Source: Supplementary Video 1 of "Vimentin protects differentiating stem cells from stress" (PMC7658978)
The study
The authors use mouse embryonic stem cells (R1 line), with or without the vimentin gene, to test what vimentin does during differentiation, cell division and protein-folding stress. They follow it by live fluorescence imaging, among other methods.

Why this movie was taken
It is part of the description of vimentin in living, dividing cells. Cells were infected with lentivirus to express H2B-IRFP (shown in green; histone label marking chromatin and nuclei) and an RFP-tagged anti-vimentin chromobody (red; a fluorescent binder that reports vimentin). No stress treatment or knockout is mentioned. The legend says only "cells"; the text around it concerns mouse embryonic stem cells, so the exact cell type and differentiation state are unsure. Single panel, with a small x/y axis marker at lower left. Images were taken 10 min apart; no clock or scale bar is visible in the first and last frames, and it is unsure whether each file frame is one time point.

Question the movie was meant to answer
Where is vimentin in cells as they go through division, and how is it distributed between the daughter cells?

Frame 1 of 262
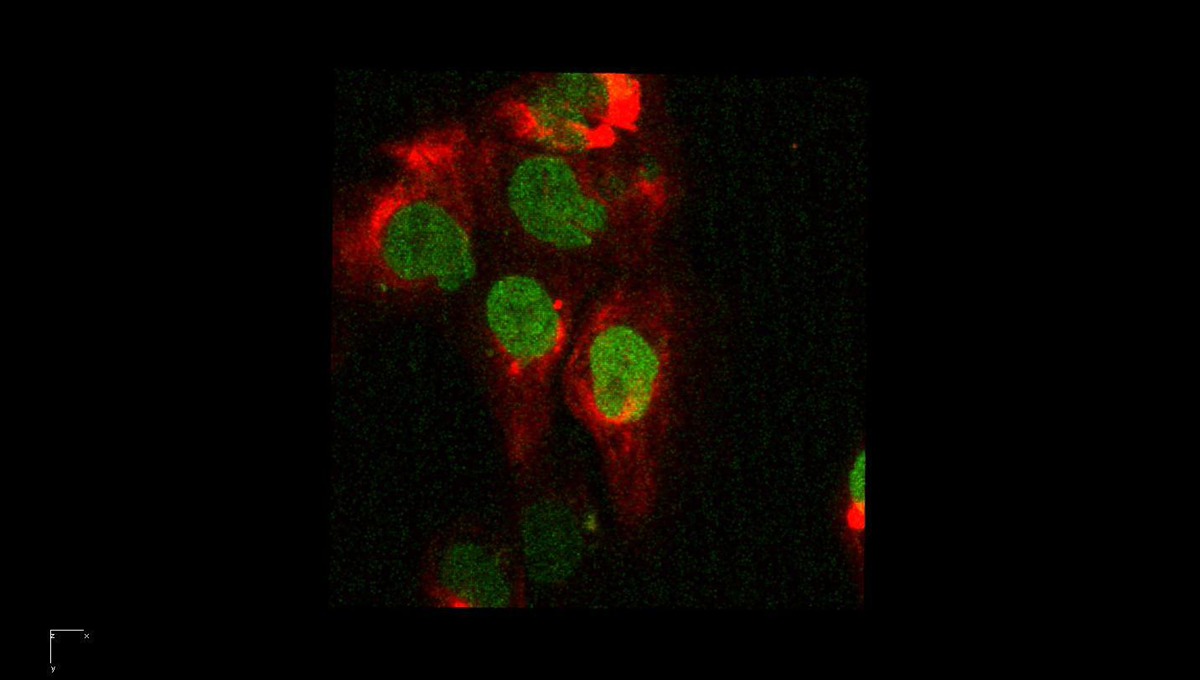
These cells are all in interphase, and most keep their vimentin gathered against one side of the nucleus. Vimentin assembles into flexible, non-polar filaments that, in other cells, are carried along microtubules by motors and often form a cage near the centrosome, where they support the nucleus and associate with protein-degradation machinery. At mitosis, kinases phosphorylate vimentin and partly disassemble or reorganise the network, so how it is divided between daughters is an open question; the movie follows chromatin (H2B) and vimentin (chromobody) together to ask it.

Here H2B fills smooth-edged, oval nuclei with no condensed chromosomes; one nucleus is deeply cleft, perhaps indented by its own cytoskeleton. In the two central cells, vimentin is densest as a crescent hugging one end of the nucleus, and fainter, fibrous signal runs into a tapering extension on that same side, so the network is already polarised before any division. The spread, elongated shapes look more like differentiating cells than a compact stem-cell colony, though identity is uncertain. Chromobody signal varies widely between cells, and a dimly labelled nucleus near the lower edge has almost none around it, which may reflect uneven lentiviral expression as much as vimentin content. The very bright clumps in the uppermost cell and the dot beside one central nucleus could be collapsed vimentin or chromobody aggregates.

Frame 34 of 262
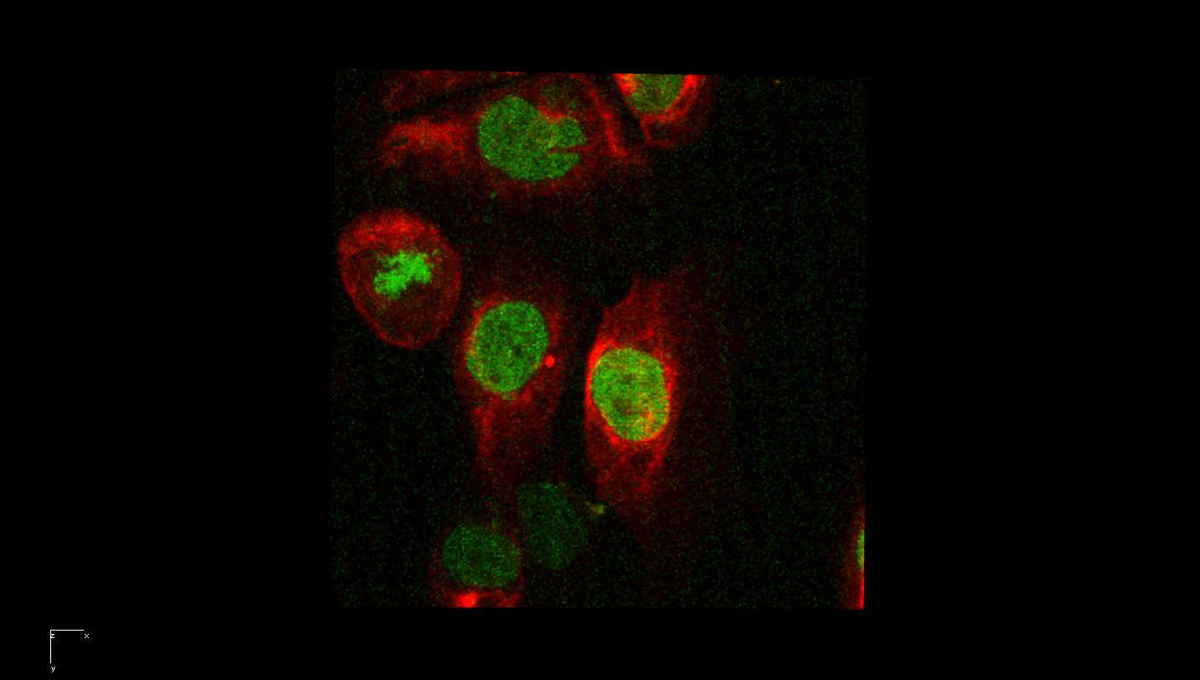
The left-hand cell has entered mitosis and reorganised its vimentin without losing the asymmetry it had in interphase. Its lobed nucleus was still intact shortly before; H2B now marks condensed, ragged chromosomes not yet in a clean plate, so the cell is probably in prometaphase or near metaphase. It has also rounded up. Vimentin now lines the whole cell edge, is sparse around the chromosomes, and remains denser in a cap on the side where the juxtanuclear mass sat. In other cells, mitotic kinases loosen the network and plectin helps tether vimentin beneath the actin cortex, clearing space for the spindle; that probably applies here. If the spindle axis runs through the cap, one daughter could inherit more vimentin, but that is a guess until it divides.

The central cells stay in interphase, and their vimentin spreads more evenly around the nucleus, so the polarity noted earlier is not fixed. The bright dot persists beside its nucleus, favouring a stable aggregate.

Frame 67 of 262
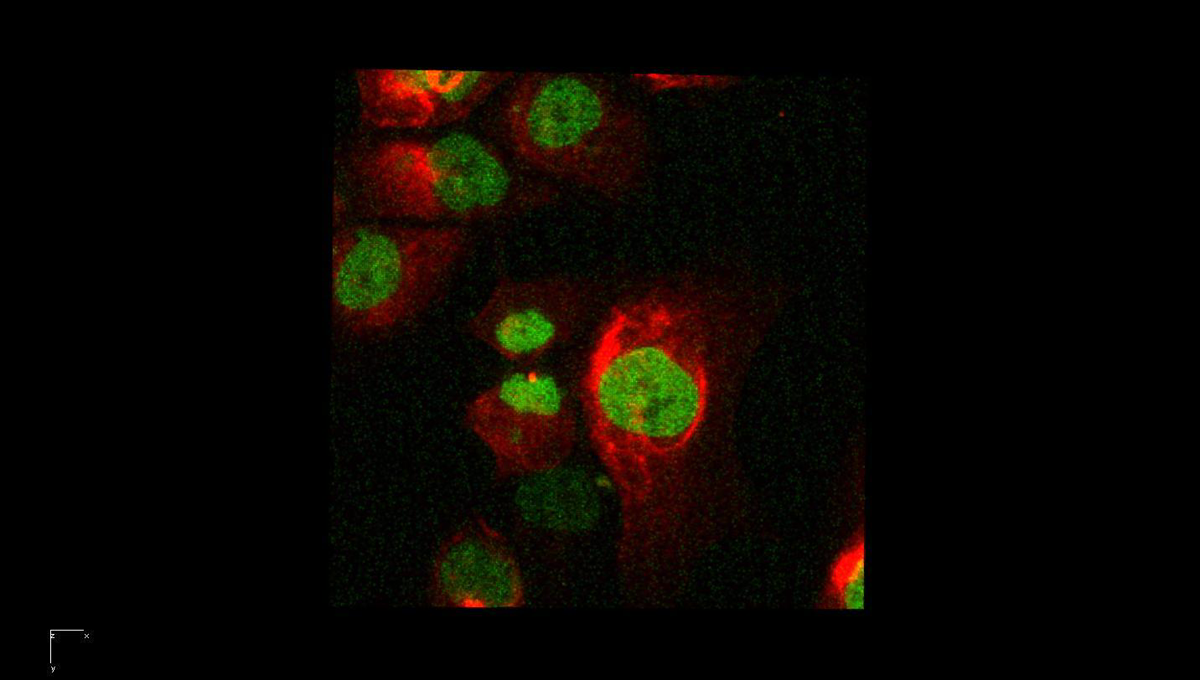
Three cells have divided over this interval, and each has given one daughter more vimentin, by roughly 1.3 to 1.6 times around the nucleus rather than all or nothing. The left-hand mitotic cell split with its cap on one side, and the daughter formed there kept the stronger signal, supporting the earlier guess. The cleft-nucleus cell is less tidy: as its chromosomes condensed, its brightest cap lay beside the future vimentin-poor daughter, and only once the plate formed was vimentin slightly denser on the other side. The daughter on that other side then built a dense juxtanuclear mass indenting its lobed nucleus, while its sister stayed dim.

The left central cell gathered vimentin into its tapering extension as its chromatin condensed. Its new daughters have compact nuclei, and the one nearer that extension has more vimentin and the bright dot, so the aggregate was not shared. Sisters come from one chromobody pool, so lentiviral variation cannot easily explain the difference, though focal plane might contribute. In two of the three cells the pre-mitotic network probably stays anchored on one side and the spindle divides across that asymmetry; in the cleft-nucleus cell filaments must have moved or reassembled during mitosis. The right central cell, still in interphase, has built thick perinuclear bundles.

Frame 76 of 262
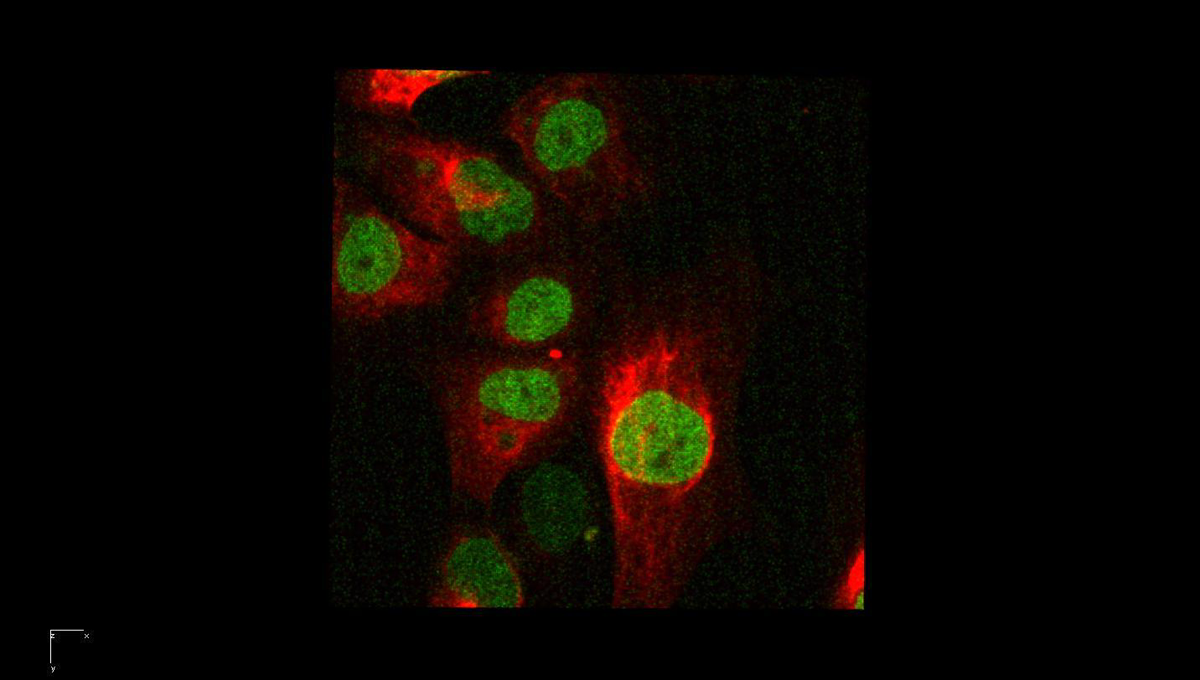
The newly divided central sisters are returning to interphase, and the unequal vimentin share persists. Their H2B-marked nuclei have enlarged and show more internal texture as the chromatin decondenses. The daughter nearer the old extension spreads and holds more vimentin, concentrated around a vimentin-free, vacuole-like space on the side away from its sister. The dimmer sister has only a small patch beside its nucleus, so both are probably rebuilding a polarised juxtanuclear network, but from different starting amounts.

The bright dot left the nuclear edge early in the interval and now sits at the boundary between the sisters. My earlier claim that one daughter inherited it is therefore unsafe: it could be an aggregate in either cell, or material caught in the intercellular bridge or a midbody remnant.

In the cleft-nucleus cell's vimentin-rich daughter, the dense mass now extends as a band across the nucleus, probably lying in a surface groove. The right central cell's nucleus has shifted toward its lower extension, leaving most dense vimentin behind it; it remains in interphase.

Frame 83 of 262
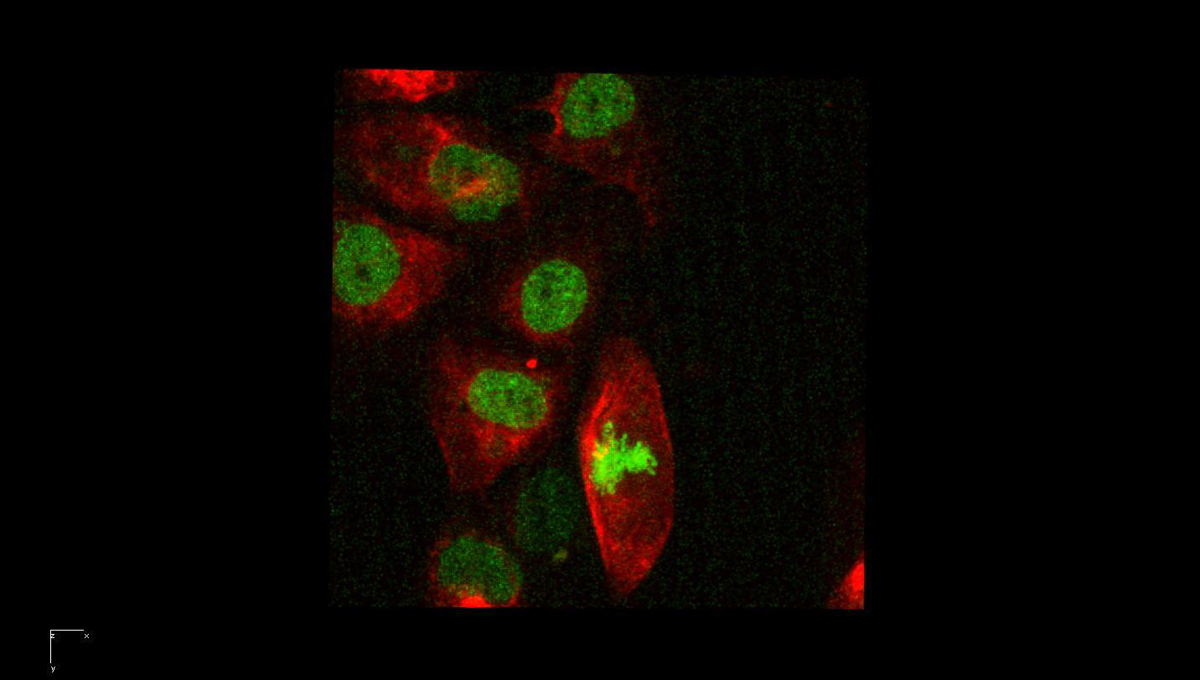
The right central cell has entered mitosis, and its vimentin cage is being reorganised as the nucleus breaks down. Its H2B stayed interphase-like until late in the interval, then resolved into separate chromosomes while vimentin still formed strands across and above the nuclear region. One image later, the chromosomes have collapsed into a compact, three-armed cluster. The cell has also drawn in its broad, thin margins and become spindle-shaped. Vimentin signal is now more diffuse through the cytoplasm, but bundles persist along the flank facing the central sisters. This probably reflects phosphorylation-driven, incomplete filament disassembly. The bundles lie beside the chromosomes along the cell's length, so a lengthwise spindle could share them more evenly than in earlier divisions. The cluster may be unfinished congression or a multipolar arrangement.

The dim central sister has moved away, while the bright dot stays near its vimentin-rich sister's nucleus. That again favours this daughter as its owner, though a midbody remnant remains possible.

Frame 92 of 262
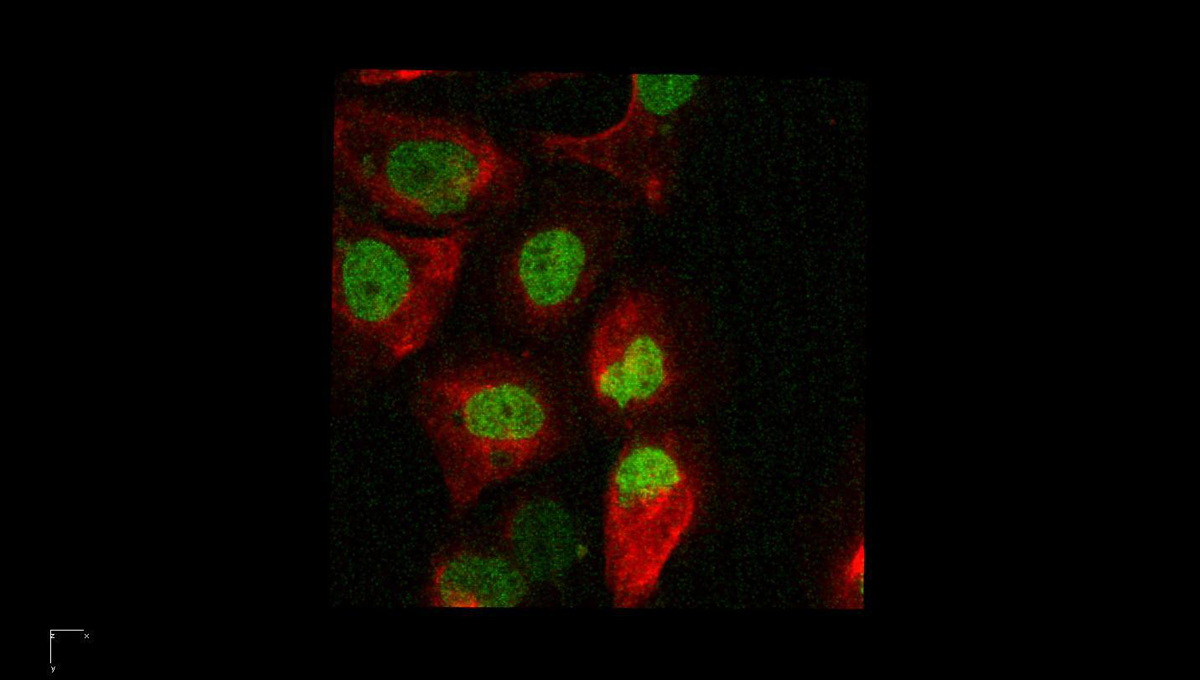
The right central cell has divided, and both daughters inherited substantial vimentin, though the lower one appears to hold more. Its three-armed chromosome cluster resolved into a plate across the cell's long axis, so that arrangement was mostly unfinished congression. My guess that a lengthwise spindle would share vimentin evenly holds only partly.

The segregation was not clean. H2B-marked chromatin still linked the separating sets on one side while the furrow cut in mainly from the other, and both new nuclei kept tapered points facing each other. That suggests lagging chromosomes or a chromatin bridge, probably from faulty spindle attachments, and may explain the upper daughter's lobed, beaked nucleus. Vimentin in both daughters lies mostly away from the division site, with strands reforming in the lower one.

The bright dot faded beside the vimentin-rich central sister's nucleus, through dispersal, clearance or leaving focus; a permanently stable aggregate is now less certain. In the cleft-nucleus cell's vimentin-rich daughter, the band crossing the nucleus has faded as vimentin gathered at one end and the nucleus became smoother.

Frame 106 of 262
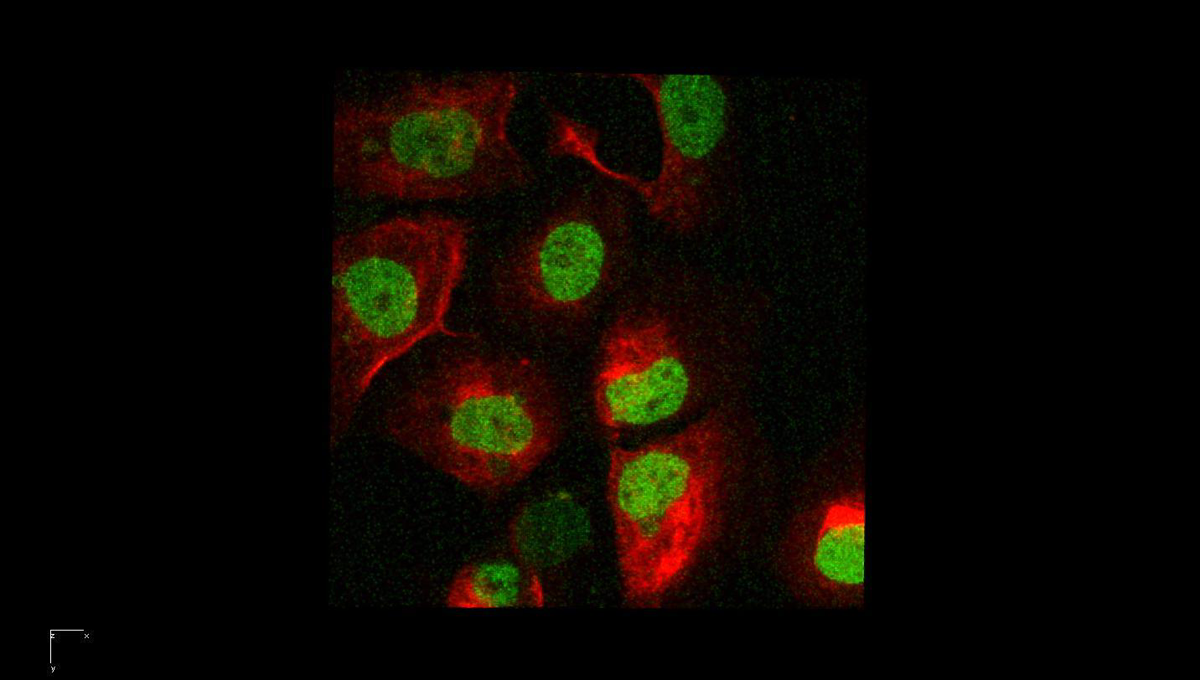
The right central daughters are rebuilding interphase networks, still with unequal vimentin. Their H2B-marked nuclei have swollen and smoothed, and the beak on the upper one is gone. Vimentin has condensed on the side away from the sister in both: a dense cap indenting the upper nucleus, and thick bundles filling much of the lower cell. Probably the filaments reassemble and motors gather them near the centrosome. This repeats the polarity seen in earlier interphase cells.

The lower daughter also carries a small, dim H2B-positive body against its nucleus. It persists while the nucleus grows, so it may be a micronucleus from the faulty segregation, or a nuclear bleb. Lying on the pole side, it suggests a chromosome that never reached the plate rather than a broken bridge.

A cell at the lower edge has abruptly entered mitosis: its chromatin coarsened, then formed a compact bar for two images, and now looks like a ring around a clear area. After the bar, the ring is more likely a plate tilted so that it is seen along the spindle, or one separating chromosome set, than early prometaphase. Vimentin lines both flanks, denser on one, but the field boundary hides part of it.

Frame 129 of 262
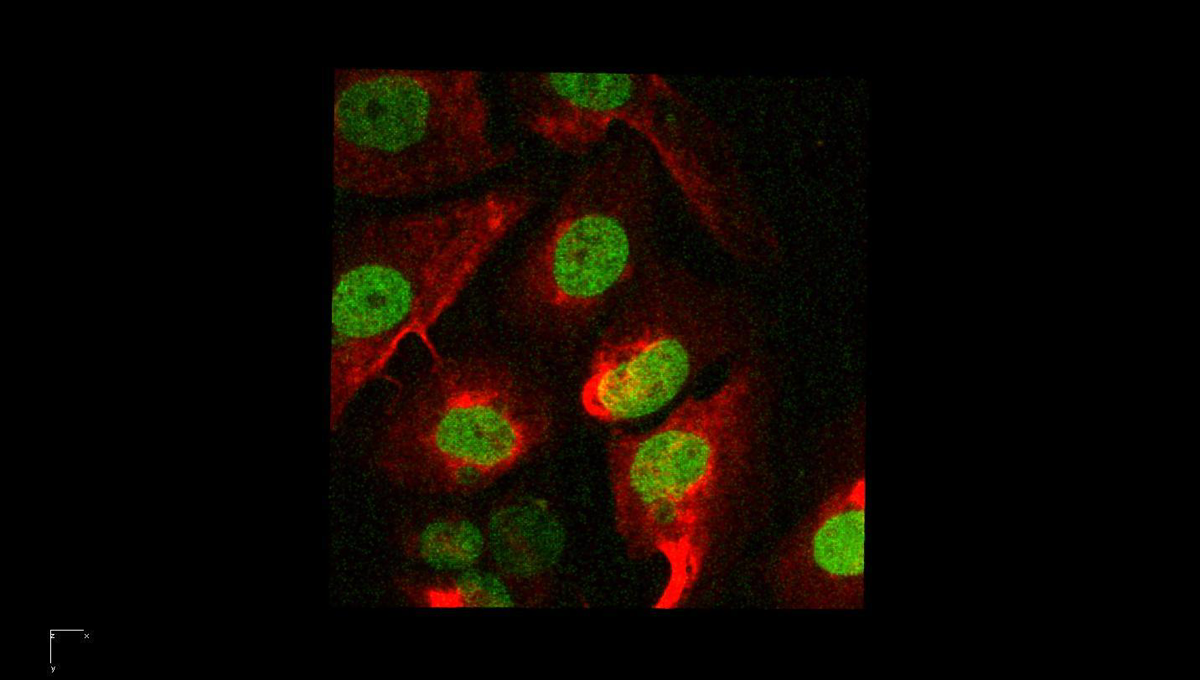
The lower-edge cell has divided, again leaving vimentin unevenly shared. The upper daughter's small, rounded H2B nucleus has almost no surrounding vimentin, while a dense mass lies beside the lower daughter's nucleus. That mass was present on one flank as the chromosomes separated, so it was probably inherited rather than newly built, though the field boundary hides part of the lower cell.

The right central daughters are compacting their networks. The upper one's broad cap has drawn into a tight crescent against one end of its nucleus, which has lost its indentation. The lower one's bundles were gradually pulled into a thick cable in a narrowing extension while its nucleus moved away, probably a retracting rear with filaments left behind it.

The micronucleus-like body persists, but a similar dim body beside the left central cell's nucleus weakens faulty segregation as its sole explanation; vacuolar or engulfed material is possible. A bright dot seen at this cell's periphery before fading again favours changing focus over clearance, if it is the earlier dot.

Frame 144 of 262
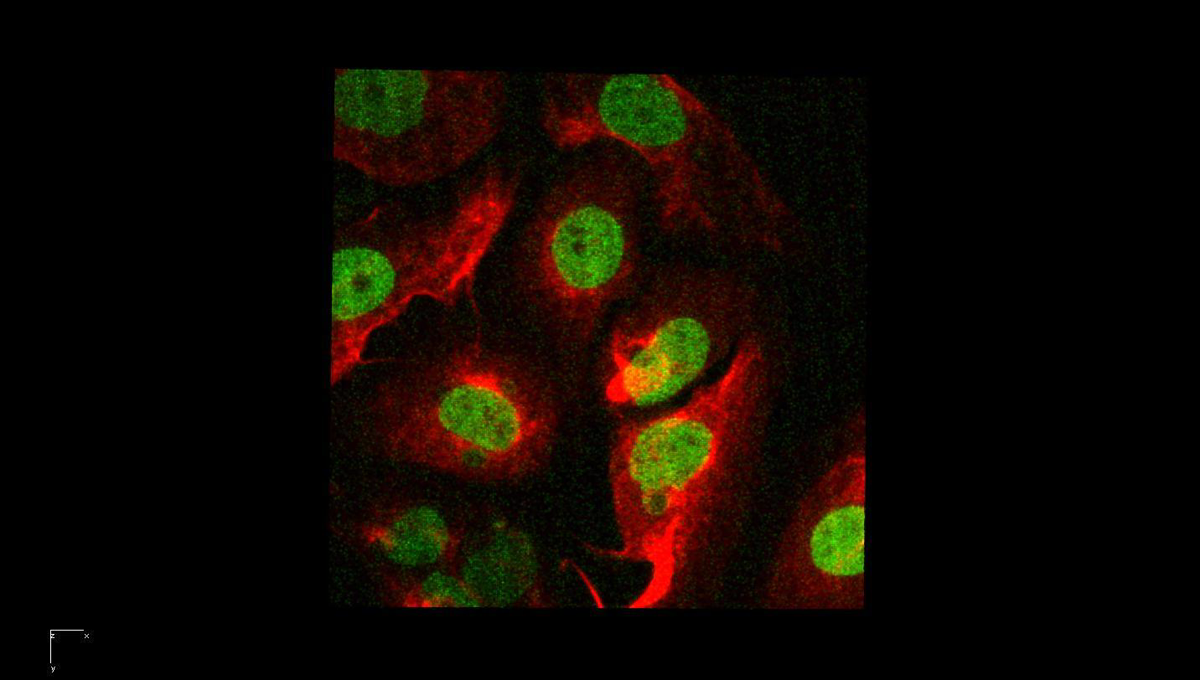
All cells stay in interphase, so this interval shows how inherited vimentin is remodelled. In the upper right central daughter, the tight crescent has become a dense knot with a looped strand, and its signal now overlaps the end of the nucleus. The nucleus has probably slid under or over the bundle, or been indented by it.

Its lower sister keeps its thick rear cable and has built a second vimentin-rich arm at the opposite end, so it is now bipolar. That weakens my idea of a simple retracting rear.

The left-edge cell's short spur was drawn into a long, thinning strand toward the left central cell as its body pulled back, probably a retraction fibre. Vimentin filaments are known to be very extensible, which would let them persist in such strands.

The vimentin-poor daughter of the lower-edge division has gained a small juxtanuclear patch, through new assembly or gathering of dispersed vimentin, so a low share need not be permanent. The dim bodies beside two nuclei persist without resolving what they are.

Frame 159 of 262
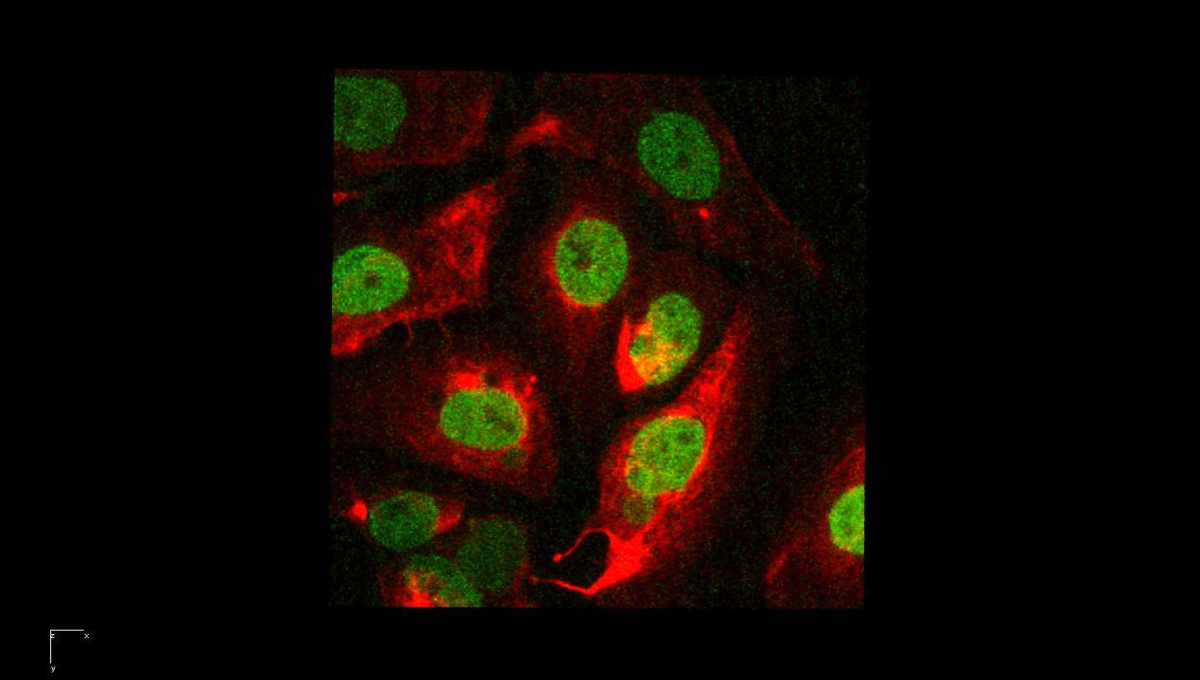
Interphase cells here pull in extensions, and their vimentin shortens with them rather than being left behind. In the lower right central daughter, the rear cable withdraws and thickens into a wedge, while its two thin processes turn from nearly straight to bowed, their bulbed tips still well out. The tips are probably still attached and the fibres have gone slack as tension fell, which partly restores my retracting-rear idea. Its opposite arm narrows, then broadens again as the margin spreads.

The left-edge cell re-spreads, and its long strand is replaced by short fibres. The upper right central daughter's loop folds into a compact wedge against its nucleus.

The vimentin-poor lower-edge daughter's patch has brightened, with a second mass across its lengthening nucleus. Recovery after unequal inheritance is therefore continuing, through synthesis or gathering.

The left central cell's dim body slides around the nucleus, so there it is a separate body, not a bleb; vacuolar or engulfed material remains possible.

